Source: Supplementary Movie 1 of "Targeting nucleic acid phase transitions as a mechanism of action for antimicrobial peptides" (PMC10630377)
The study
The authors mix short, positively charged antimicrobial peptides (P113, Os-C, Buforin-2) with RNA in the test tube, in cell extract and in E. coli, and ask how the peptides affect the physical state of nucleic acids.

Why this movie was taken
It is part of the basic in vitro description of peptide-RNA condensates. There are no cells. P113 was mixed with poly(A) RNA in buffer (for the related still figure: 300 µM P113, 2000 ng/µL RNA; probably the same here, with 150 mM KCl and 5% PEG) and imaged by confocal microscopy in a coated well. Green is FITC-labelled P113, mixed about 1:19 with unlabelled peptide; the green bodies are P113-poly(A) condensates and the RNA is not shown. Single panel. The printed clock runs from 0 to 1175 s over 236 frames, about 5 s apart. Scale bar 10 µm. In the last frame the lower part is black, apparently an incomplete scan.

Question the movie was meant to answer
How do the condensates behave over about 20 min, individually and relative to their neighbours, and what does this suggest about their material state?

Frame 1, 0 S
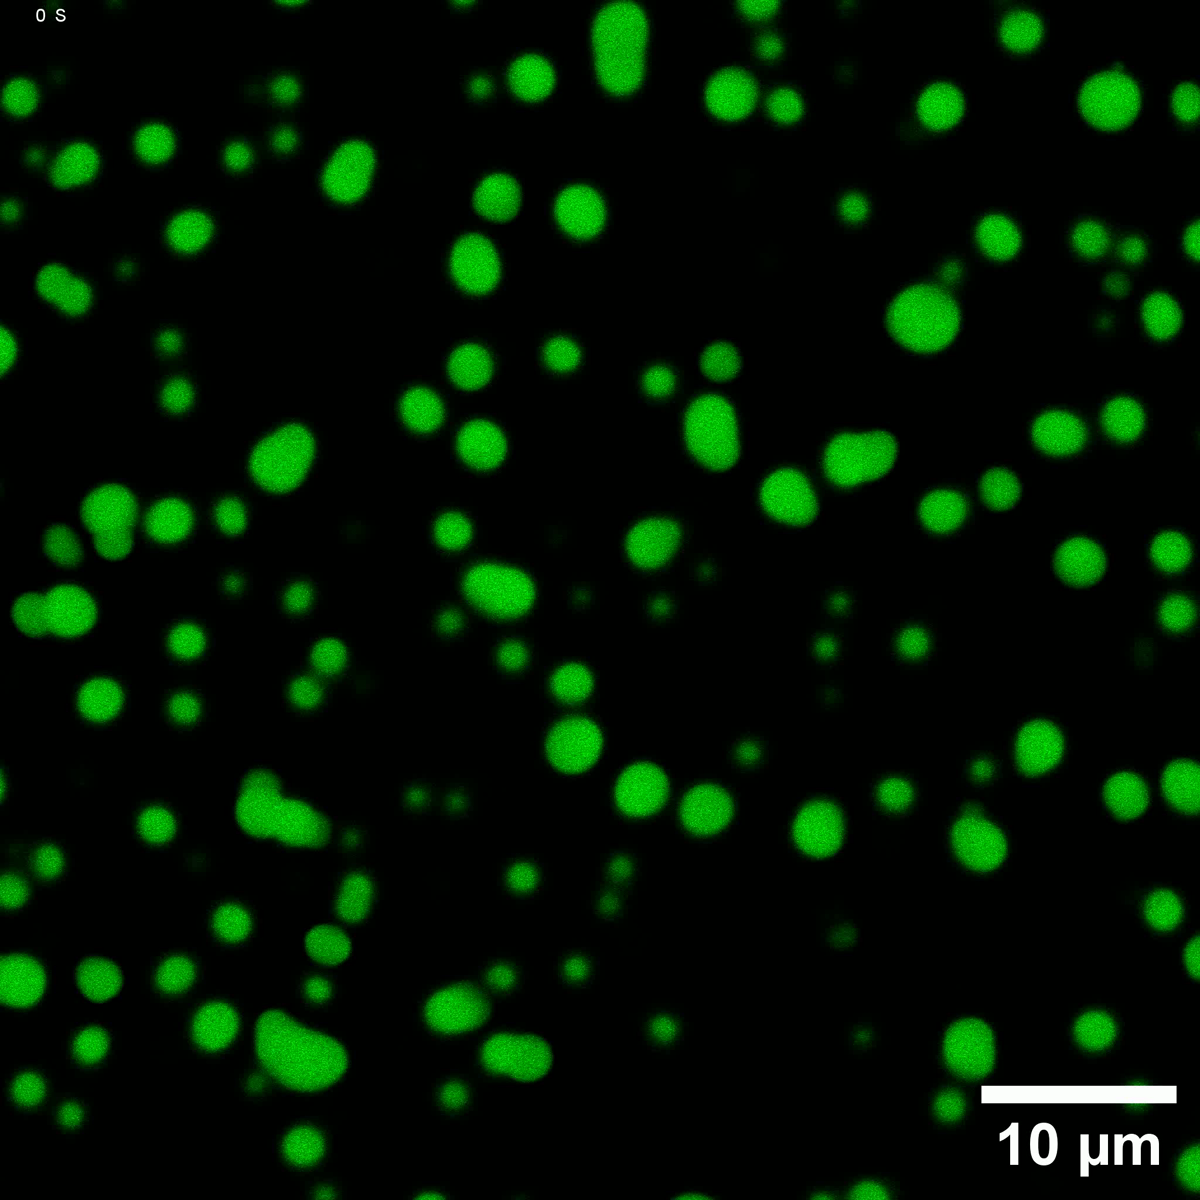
P113, a short histidine-rich peptide with several positive charges, has condensed with poly(A), a long chain of negative phosphates. Each RNA can bind many peptides and each peptide can bridge RNAs, so together they separate into a dense phase, helped by PEG crowding and weakened by salt screening. No cells, enzymes or energy supply are involved. FITC-P113 reports the peptide only; poly(A) is inferred to share these bodies.

Condensation is already well advanced at clock zero, which is therefore not the moment of mixing. P113 is strongly concentrated in bodies about 1 to 4 µm across, against a nearly dark surrounding solution, and fills them evenly without a visible shell or core. Most are round, as expected if surface tension shapes them. Others are ovals, peanuts with a waist, or a bent three-lobed body, probably droplets caught partway through merging. In a few touching pairs one lobe is dimmer, which could mean less peptide or simply a droplet lying at another height, as the faint small bodies probably do.

The film now tests material state: a fluid should fuse and round up, a gel should stick and keep its lobes. One frame cannot distinguish slow fusion from arrest.

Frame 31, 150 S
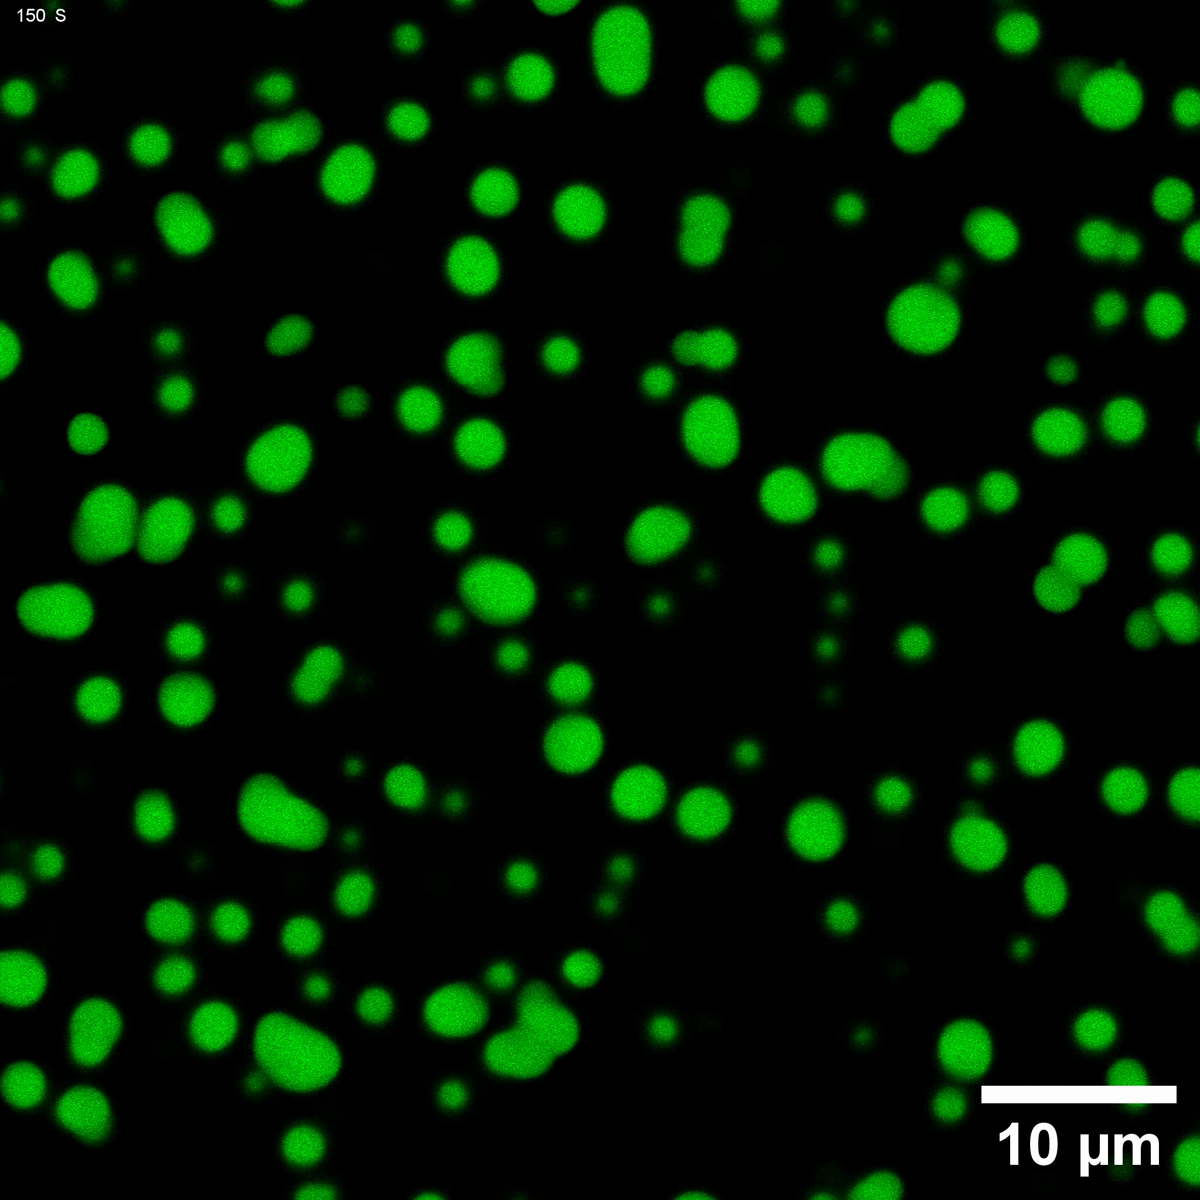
The condensates are fusing and relaxing like viscous liquid droplets. The left-hand peanut has become a smooth oval, two neighbouring lobed pairs have each become one oval, and the three-lobed body has filled in its notch. Surface tension is probably pulling peptide and RNA across each neck, slowed by internal viscosity. Micrometre-sized pairs need tens of seconds to minutes. One small droplet joined by a dim newcomer was nearly round within about 75 s, whereas larger elongated bodies are still not round, so gel-like patches or drag from the well surface remain possible.

Most droplets barely move, suggesting they rest on the coated bottom. New ones appear, often dim at first, and some land against residents, starting new mergers such as the bent body low in the field. They have probably sedimented from above, which favours height over peptide content as the cause of dim lobes. Small droplets persist beside large ones, so growth here comes visibly from contact, with no clear Ostwald ripening.

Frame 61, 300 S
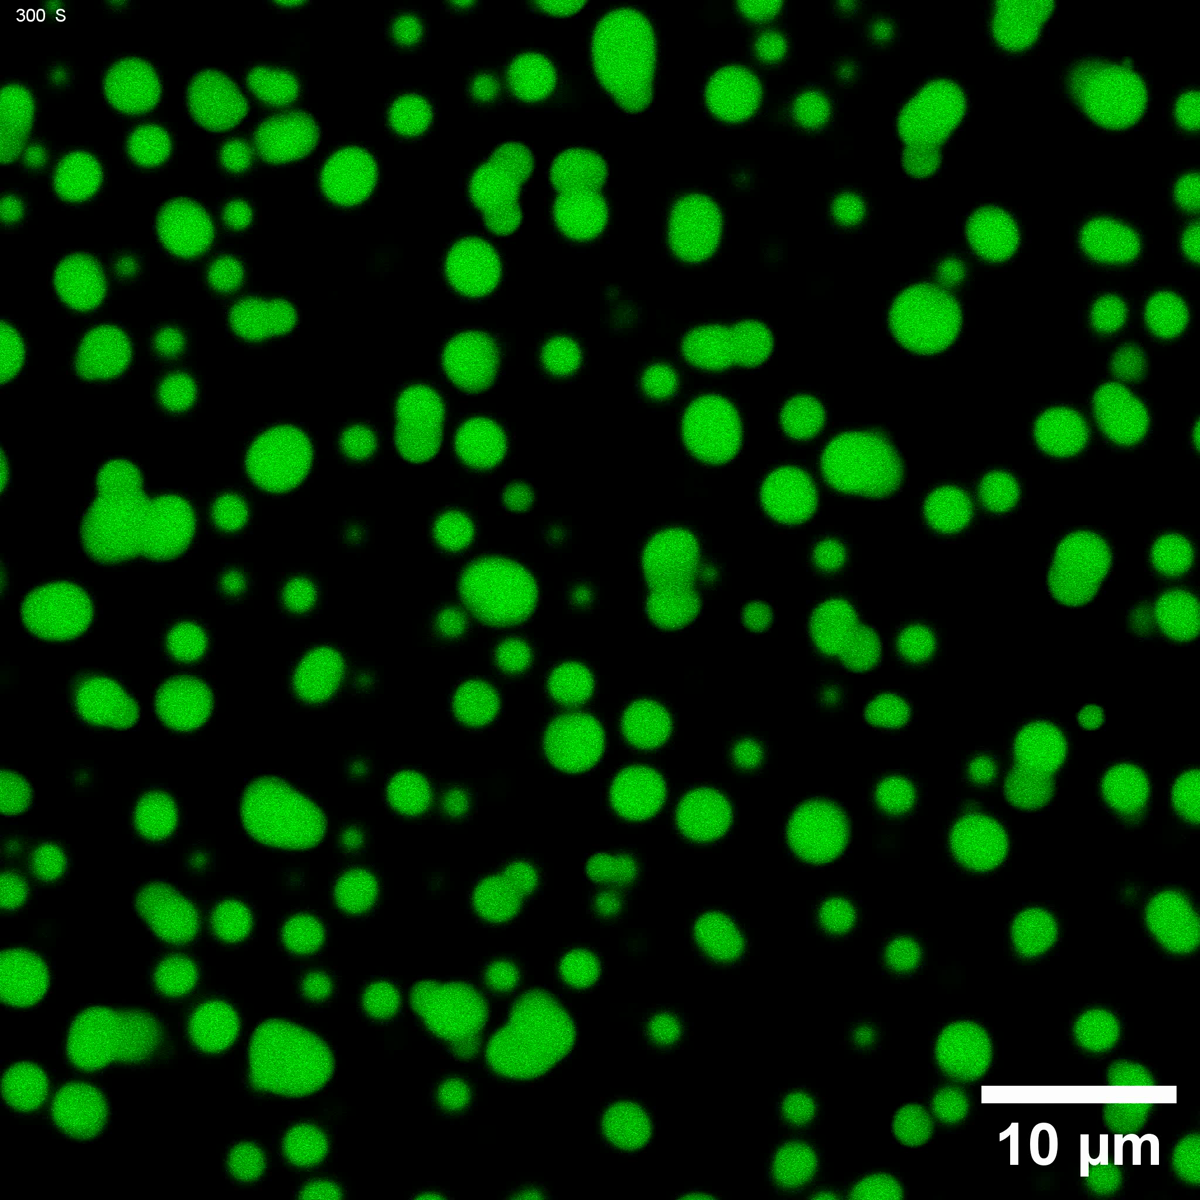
The condensates keep behaving as viscous liquids, while sedimentation supplies new partners. A two-lobed pair near the right side has almost filled its neck, the upright peanut above centre has become an oval, and the bent body low in the field has filled in to a pear. Isolated older ovals are rounding too: those about 3 to 3.5 µm across that were 1.2 to 1.4 times longer than wide at 150 s are now about 1.1 to 1.2. The last stage is slow because the driving curvature fades as a drop rounds; neither pinning on the coated well nor gelation is stopping it.

Arrivals now outpace visible losses by fusion, and droplets cover more of the surface, about 21% against 16% at 150 s. One landed dim near the centre and matched its neighbours' brightness within about 25 s, supporting focal height rather than low peptide content. Another arrival right of centre took up faint small droplets, then gained a second partner.

Proximity alone is not enough: the upright central pair stays separate across a thin gap. At the left, a close pair joined about 25 s after a third droplet landed on one of them, perhaps because its added volume closed the gap.

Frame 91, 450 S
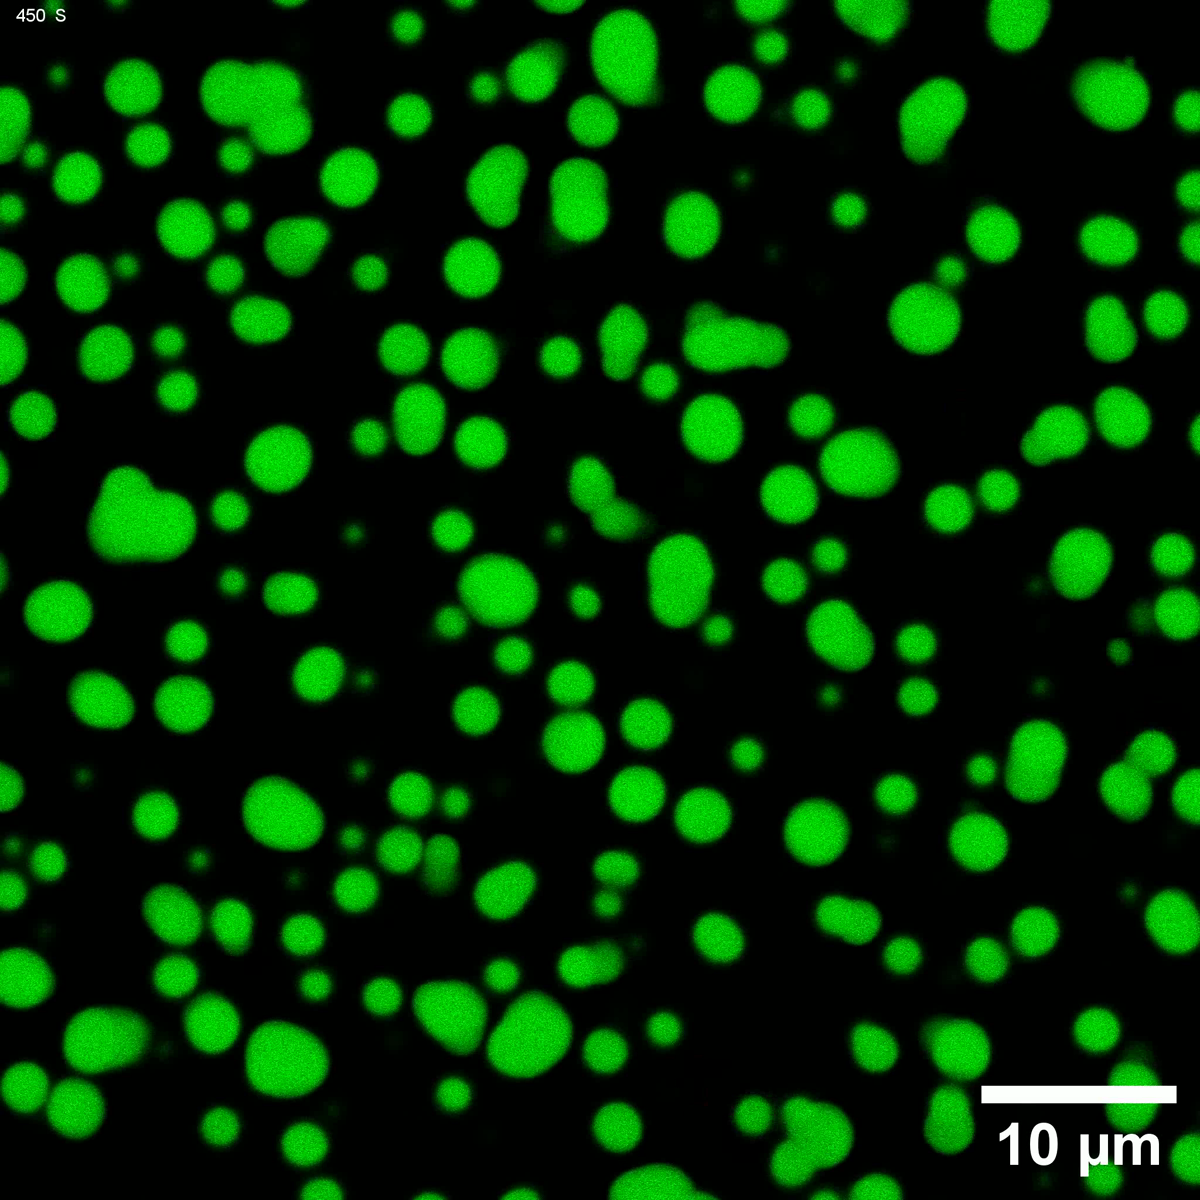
P113-poly(A) condensates keep gathering by landing and coalescing, and fusion now nearly balances arrival. Their number rises only from about 160 to 168 in these 150 s while their cover grows from 21 to 25% of the surface, and fewer droplets land on bare well than in the previous interval. Where a body is left alone, surface tension wins: the upright peanut near the centre loses its waist over roughly 100 to 150 s and becomes a straight-sided capsule about 5 µm long. The two-lobed and three-lobed bodies above it also smooth out. That slow, continuous neck filling suggests a very viscous fluid rather than a set gel.

Bodies that keep gaining partners stay irregular. The pair right of centre took a third droplet by about 375 s and a dim fourth by 450 s. At upper left, three separate neighbours became one lobed body, perhaps bridged by arriving material. Odd outlines can therefore reflect recent additions.

Older isolated ovals are approaching circles, with lengths now within about 5 to 15% of their widths, so neither surface pinning nor gelation holds them out of shape. The upright central pair and two large low neighbours still sit side by side unfused. A small droplet beside the large upper-right one has brightened and looks slightly wider rather than shrinking, through growth or a small focus change, again giving no sign of Ostwald ripening.

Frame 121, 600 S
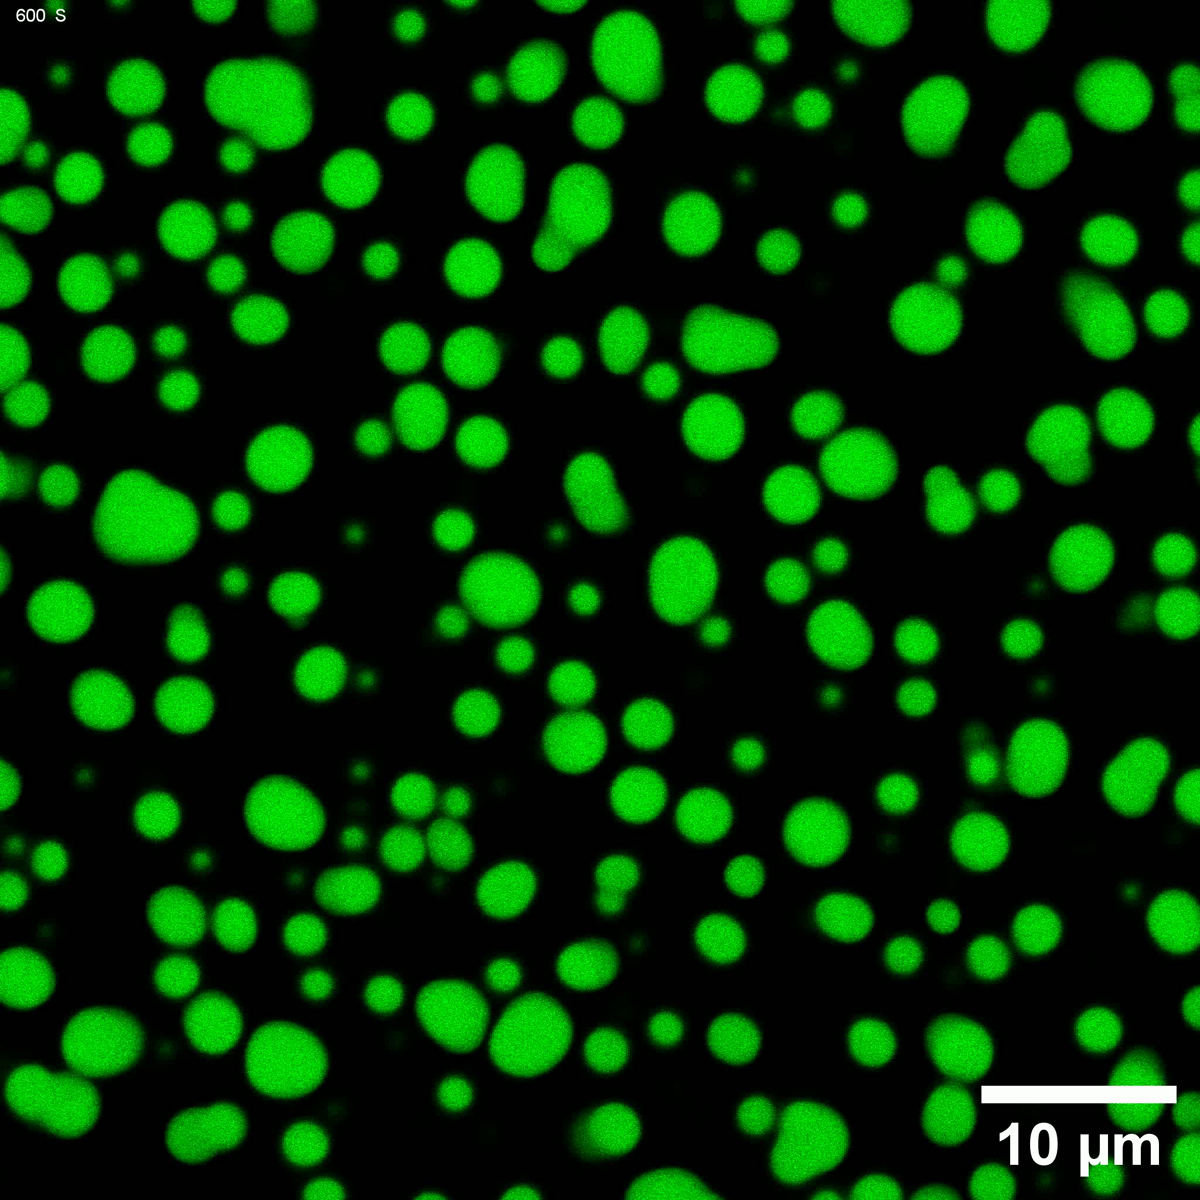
P113-poly(A) condensates keep relaxing as viscous fluids where recruitment pauses. The left three-lobed body and the multi-lobed body right of centre lose most of their notches, the central pair becomes one elongated body, and the capsule below it shortens and widens into an oval. Material is therefore still flowing at 10 min, which argues against general gelation. Older isolated ovals now change little because they have almost reached circles, with lengths within about 3 to 10% of their widths. This is the end of relaxation, not pinning on the well.

New arrivals can be more mobile than residents. A small droplet landing right of centre at about 500 s shifted roughly 1.5 to 2 µm over the next 50 s, touched a nearly stationary neighbour and joined it through a neck that persists at 600 s. It may not yet have adhered firmly. Other landings add lobes to the capsule above centre and build a lobed upper-right body.

The upright central pair and the two large low neighbours remain unfused, and the small droplet beside the large upper-right one persists, so contact still drives the visible growth.

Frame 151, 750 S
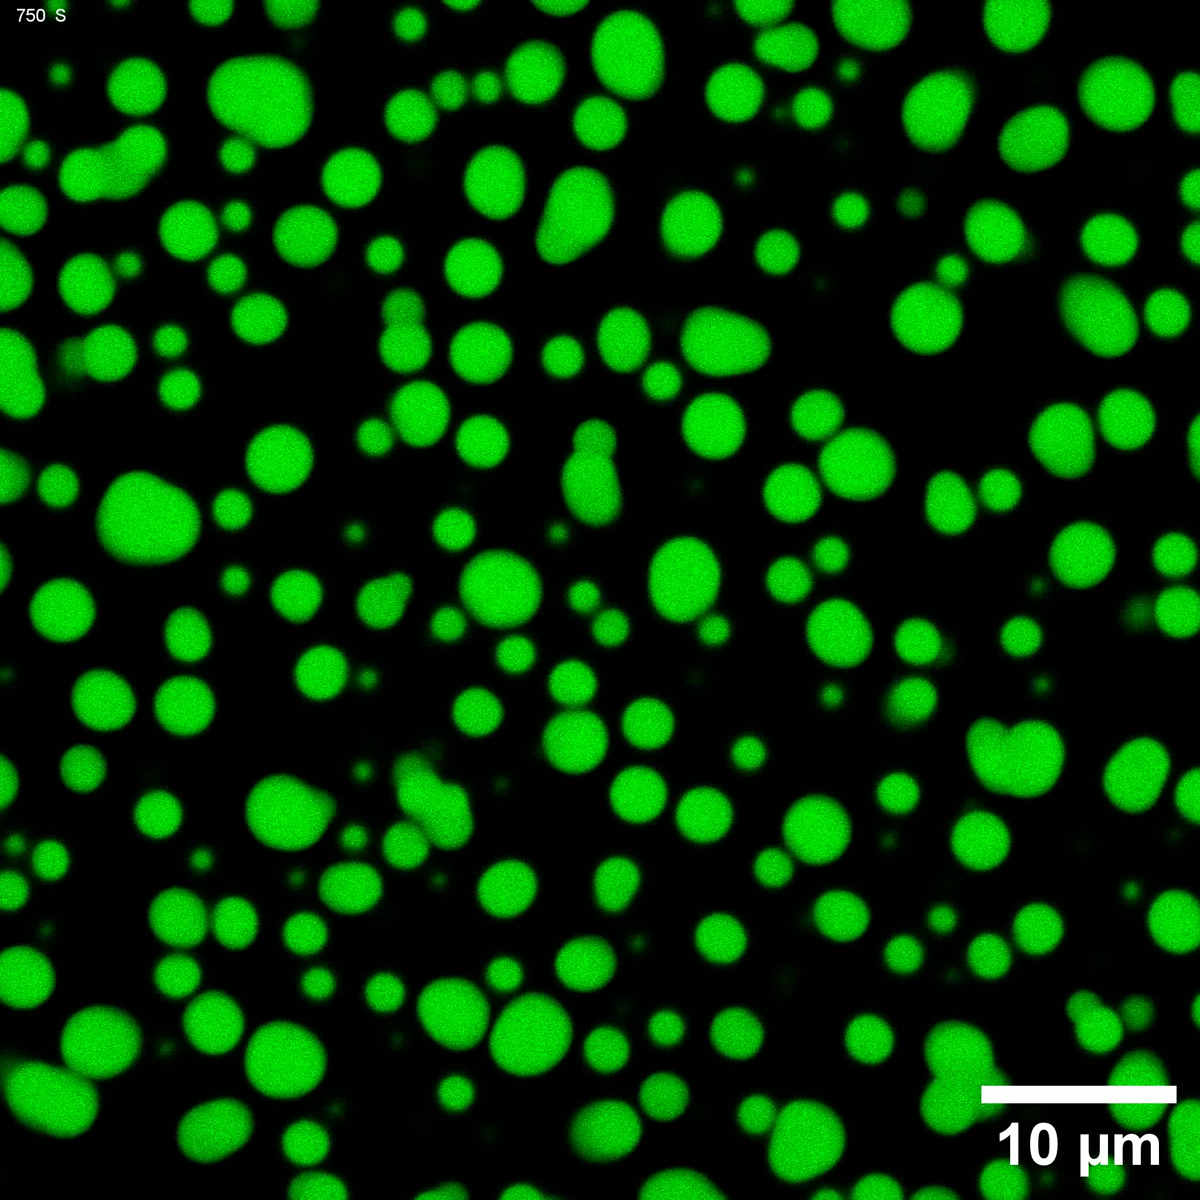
P113-poly(A) condensates still flow at 12.5 min with no obvious sign of hardening. Over these 150 s, several lobed bodies about 3 to 5 µm long, including two peanuts at lower left and three at the right, fill their necks and become ovals or nearly round. Earlier bodies of similar size took about as long, so internal viscosity has probably not risen much. The large three-lobed body at the left also keeps rounding.

Bridging by incoming material, only a guess earlier, is now better supported. At upper left, dim material settles between two long-separate droplets at about 665 s and links them into one lobed body by 700 s. Bridging is not always needed, though: low left of centre, droplets that had sat side by side for minutes join at about 655 and 685 s, before a dim newcomer appears beside them at about 690 s. A fresh landing also starts a merger on the central oval at about 715 s.

A droplet that landed left of centre at about 650 s gained a small lobe, which then swung around its side, suggesting weak early adhesion to the well. The upright touching pair and two large low neighbours remain unfused, so a thin film of solution may still separate them.

